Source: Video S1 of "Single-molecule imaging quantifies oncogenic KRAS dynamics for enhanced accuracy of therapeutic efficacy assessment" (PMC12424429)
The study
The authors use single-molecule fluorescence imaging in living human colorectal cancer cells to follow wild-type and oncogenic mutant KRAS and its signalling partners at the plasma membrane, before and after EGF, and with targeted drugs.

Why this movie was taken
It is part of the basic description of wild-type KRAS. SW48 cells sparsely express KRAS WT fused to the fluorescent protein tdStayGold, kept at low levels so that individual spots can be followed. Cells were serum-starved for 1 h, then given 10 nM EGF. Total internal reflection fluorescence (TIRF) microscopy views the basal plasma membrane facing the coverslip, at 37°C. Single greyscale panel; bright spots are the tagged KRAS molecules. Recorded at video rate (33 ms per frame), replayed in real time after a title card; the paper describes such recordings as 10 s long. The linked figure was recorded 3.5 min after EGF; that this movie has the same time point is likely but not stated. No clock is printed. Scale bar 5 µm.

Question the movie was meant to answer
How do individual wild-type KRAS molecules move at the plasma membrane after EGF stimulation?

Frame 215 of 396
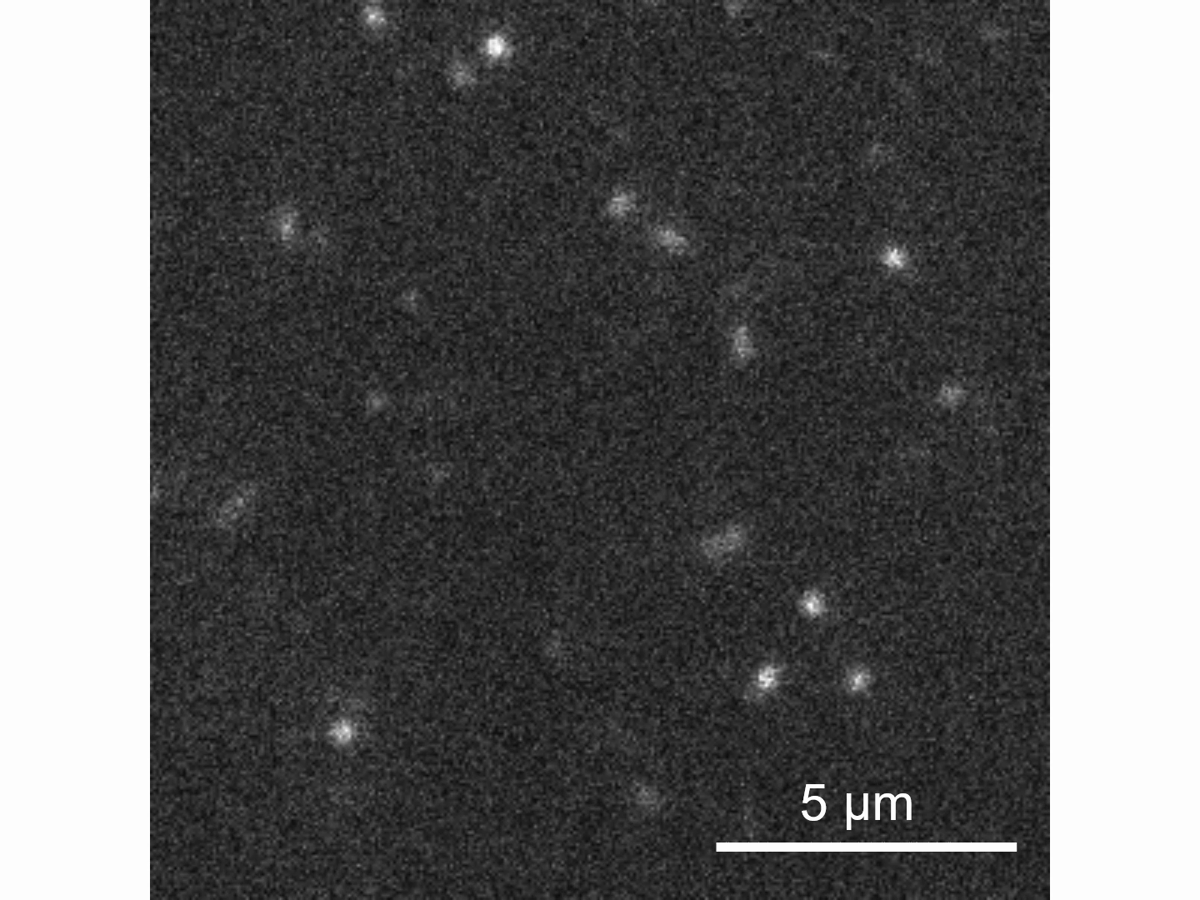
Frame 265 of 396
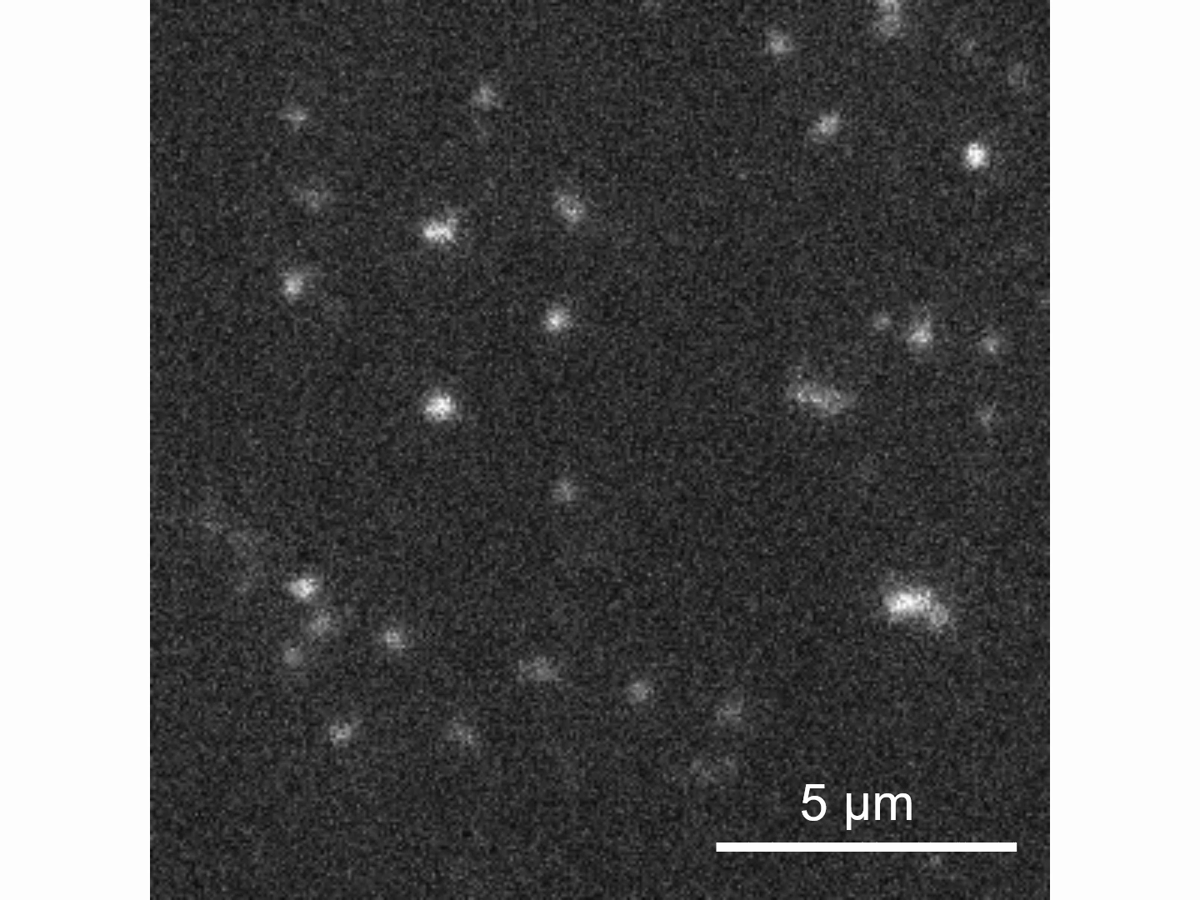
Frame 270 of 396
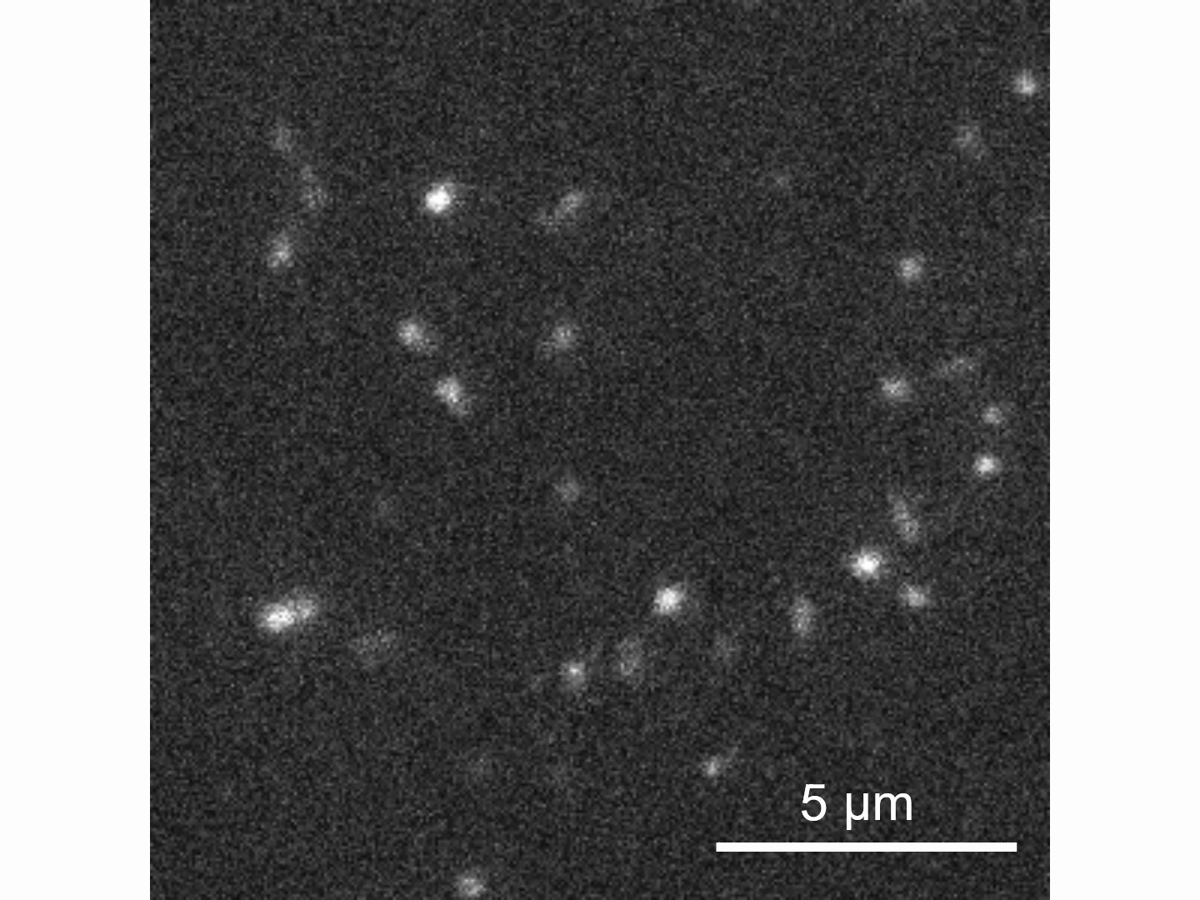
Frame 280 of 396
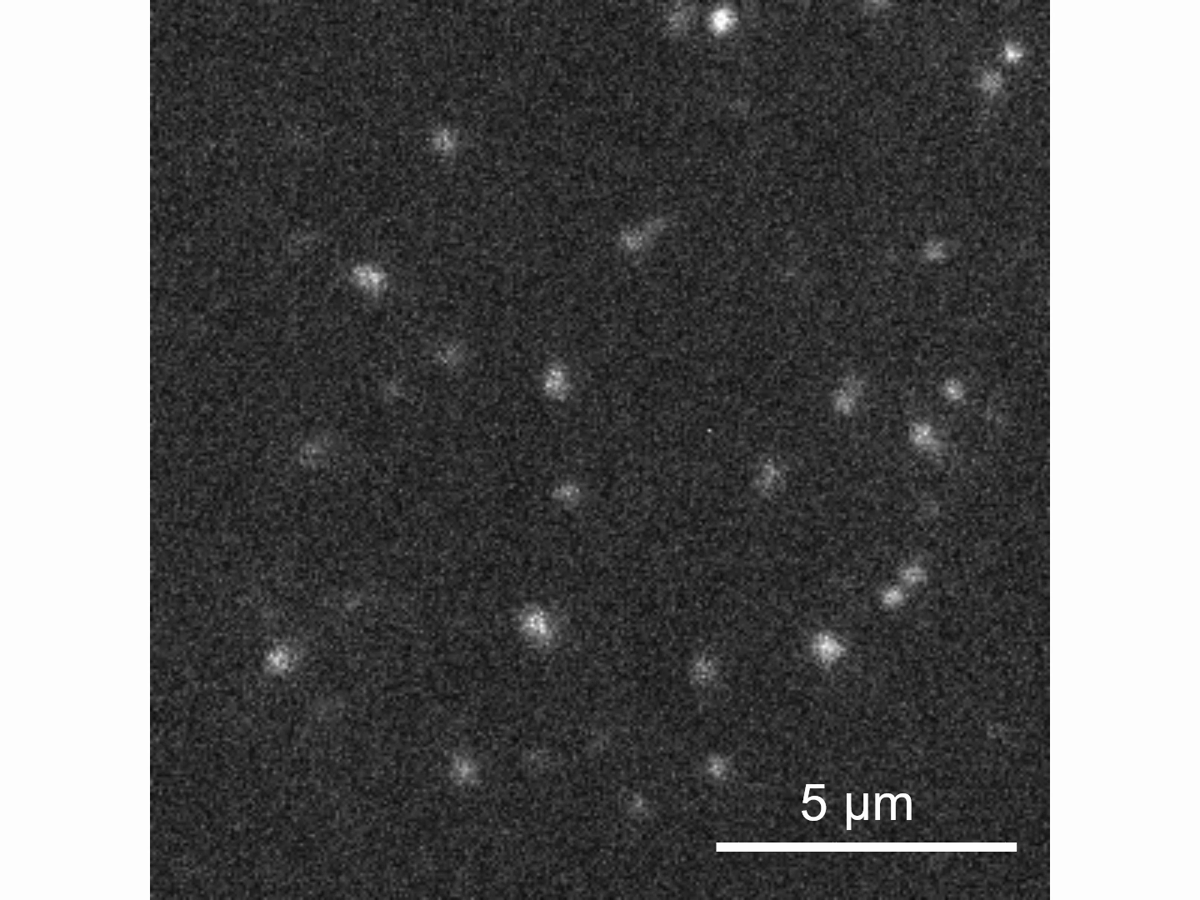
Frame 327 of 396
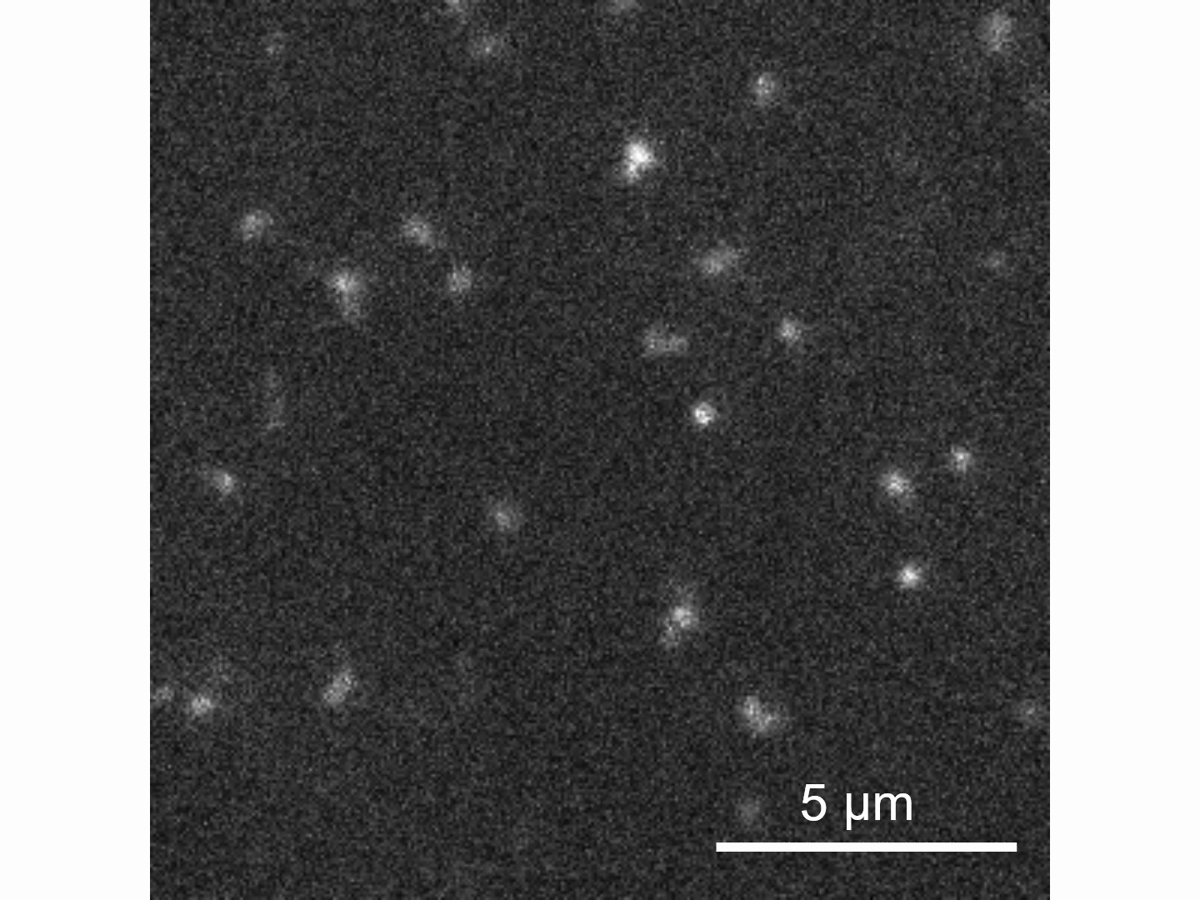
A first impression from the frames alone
A single KRAS signal is immobile for almost a second, then leaves abruptly. Frames 265, 270, 271, 280 and 282 show a dim spot at one site while its neighbours rearrange. The notes give a stay within about 0.1 µm for about 0.95 s, then a position 0.6 µm away one frame later. Free diffusion at about 0.8-1 µm²/s would carry a molecule nearly 2 µm in that time. Inference: KRAS switched from a bound or trapped state to the free state. The cause could be an effector, SOS, a GAP, a lipid nanodomain or a cortical compartment. The movie has no GTP or effector readout, and the signal at the new position could be a different molecule.

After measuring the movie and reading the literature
KRAS molecule stops for a second, then leaves
One fluorescent KRAS molecule diffusing on the inner face of a cancer-cell membrane stops at one spot for about 0.95 s and then diffuses away, which is the "transient trapping" that the source paper itself defines, plots and counts.

What held the molecule is untested: this movie has one colour and no partner signal, and no wild-type movie before EGF was supplied. What follows is about motion, and about one event.

KRAS is fixed to the inner face of the plasma membrane by a lipid tail and normally diffuses there freely. The spot chosen by the first reader wanders in from frame 251, stays at one place from frame 259 to 287, about 0.95 s, and wanders off until frame 307. It moves at roughly 1 µm²/s on either side. The first step away is 0.67 µm, at 287 to 288, slightly earlier than reported. No repeated frame lies in the hold. No simulated molecule diffusing at 0.3 µm²/s or faster held for even 15 frames, in 1500 tracks per speed.

It is the same molecule throughout, as far as can be judged. The nearest other spot was 1.6 µm away before capture and 2.2 µm away at release, and the tag lasts about 10 s before bleaching.

"Immobile" needs a caveat. The spread is slightly larger than the noise and grows with time, so there is a little creep or stage drift, and at a strict 50 nm radius my detector cuts the hold.

The event is one clean case among 66 holds in 305 tracks. Holds also appear in the G13D movie (203) and the SOS1 movie (842), one movie each.

None of this is new. The source paper calls it transient trapping, cites this movie for it, and prints image strips of similar stops. Its plots after EGF have a mean of 331 ms and a tail beyond 1 s, so this hold is long but within range.

The paper shows KRAS trapped with SOS1 in a larger zone, or with BRAF in a smaller one for 1.1 s, and shortened traps when phosphatidylserine is removed. My rough zone falls between its two examples, so I do not name a partner. Earlier work had fitted switching states to KRAS and found isolated tails almost lack the slow state; another study placed the immobile state in ~70 nm domains.

A small lead, that the spot is 30 to 40% dimmer while held, is not a rule: 2 of 7 clean holds in this movie and 0 of 3 in G13D dimmed that much, and 2 of 29 control windows did so by chance.

Verdict: a correct observation, rightly read as a trapped-to-free switch, with an untested cause. It is the paper's own main result.

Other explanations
1. Bleaching plus a replacement molecule (under 2%). For: the spot is dimmer while held. Against: tdStayGold bleaching lifetime 10.4 s, about 0.003 per frame; new tracks appear at 0.013 per µm² per frame, an overestimate because broken tracks count; no neighbour close enough; two swaps would be needed to explain the dimming.
2. Free diffusion by chance (negligible): 0 of 1500 simulated tracks at each of 0.3, 0.45 and 0.96 µm²/s held for 15 frames. A molecule slowed to 0.1 µm²/s did so in 1 of 1500, longest 15 frames.
3. Slow creeping with a large partner instead of a fixed trap (about 20%, overlapping the main reading). For: displacement grows with lag, and SOS1 moves slowly (median 0.032 µm²/s). Against: total centroid shift is only about 25 nm, and drift was not measured separately.
4. Debris, hot pixel or repeated frames (about 1%): it arrives and leaves in one track, fluctuates frame to frame, and no repeated frame lies within it.
5. Lipid nanocluster, cortical compartment or shallow pit as the cause (about 40%). For: phosphatidylserine depletion lowers trapped fraction, shortens traps and enlarges zones. Against a pit in particular: dimming is not consistent across holds.
6. GAP binding: no evidence for or against.

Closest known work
Nearest: PMC12424429 (source, opened). Same protein, cells, movie and phenomenon. Nothing about the motion is left as new; only this individual molecule is not highlighted.
PMC7060043 (eLife 2020, passages opened): KRAS4b with fast, intermediate and nearly immobile states by hidden Markov model, the slow state linked to effector engagement; isolated tails have a negligible slow fraction. Already does the state-model and tail-only tests the first reader proposed; different tag.
PMC7060040 (eLife 2019, passages opened): KRas G12D immobile in ~70 nm domains in U2OS cells, transitions mostly through an intermediate state. This event looks direct at 33 ms, but one event at that rate cannot contradict it.
PMC2916832 (search listing only, not opened): transient immobilisation of active H-Ras in nanoclusters.

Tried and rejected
Repeated frames as the cause: rejected. Spot swap: rejected on distances, new-track rate and bleaching lifetime. Free diffusion: rejected by simulation. Dimming as a mark of trapping: not supported. Pooled held signal is lower in WT (32 against 45), but the within-track median log ratio is +0.11 in WT (12 of 35 negative) and +0.03 in G13D (n = 76); in the cleaner set 5 of 7 WT holds and 1 of 3 G13D holds were dimmer at all. Repeat use of the site: no other hold within 400 nm. The other long WT hold (frames 102 to 141) is crossed by brighter spots and is not one clean molecule. The longest raw holds in a check were the printed scale bar, masked afterwards. A small-zone BRAF reading, held in my first draft, was dropped after the zone was measured. My detector counts some chance holds (3.7% of time at 0.3 µm²/s), and hold counts depend on radius (31, 46 and 66 in WT at 50, 75 and 100 nm), so its fractions cannot be set beside the paper's.

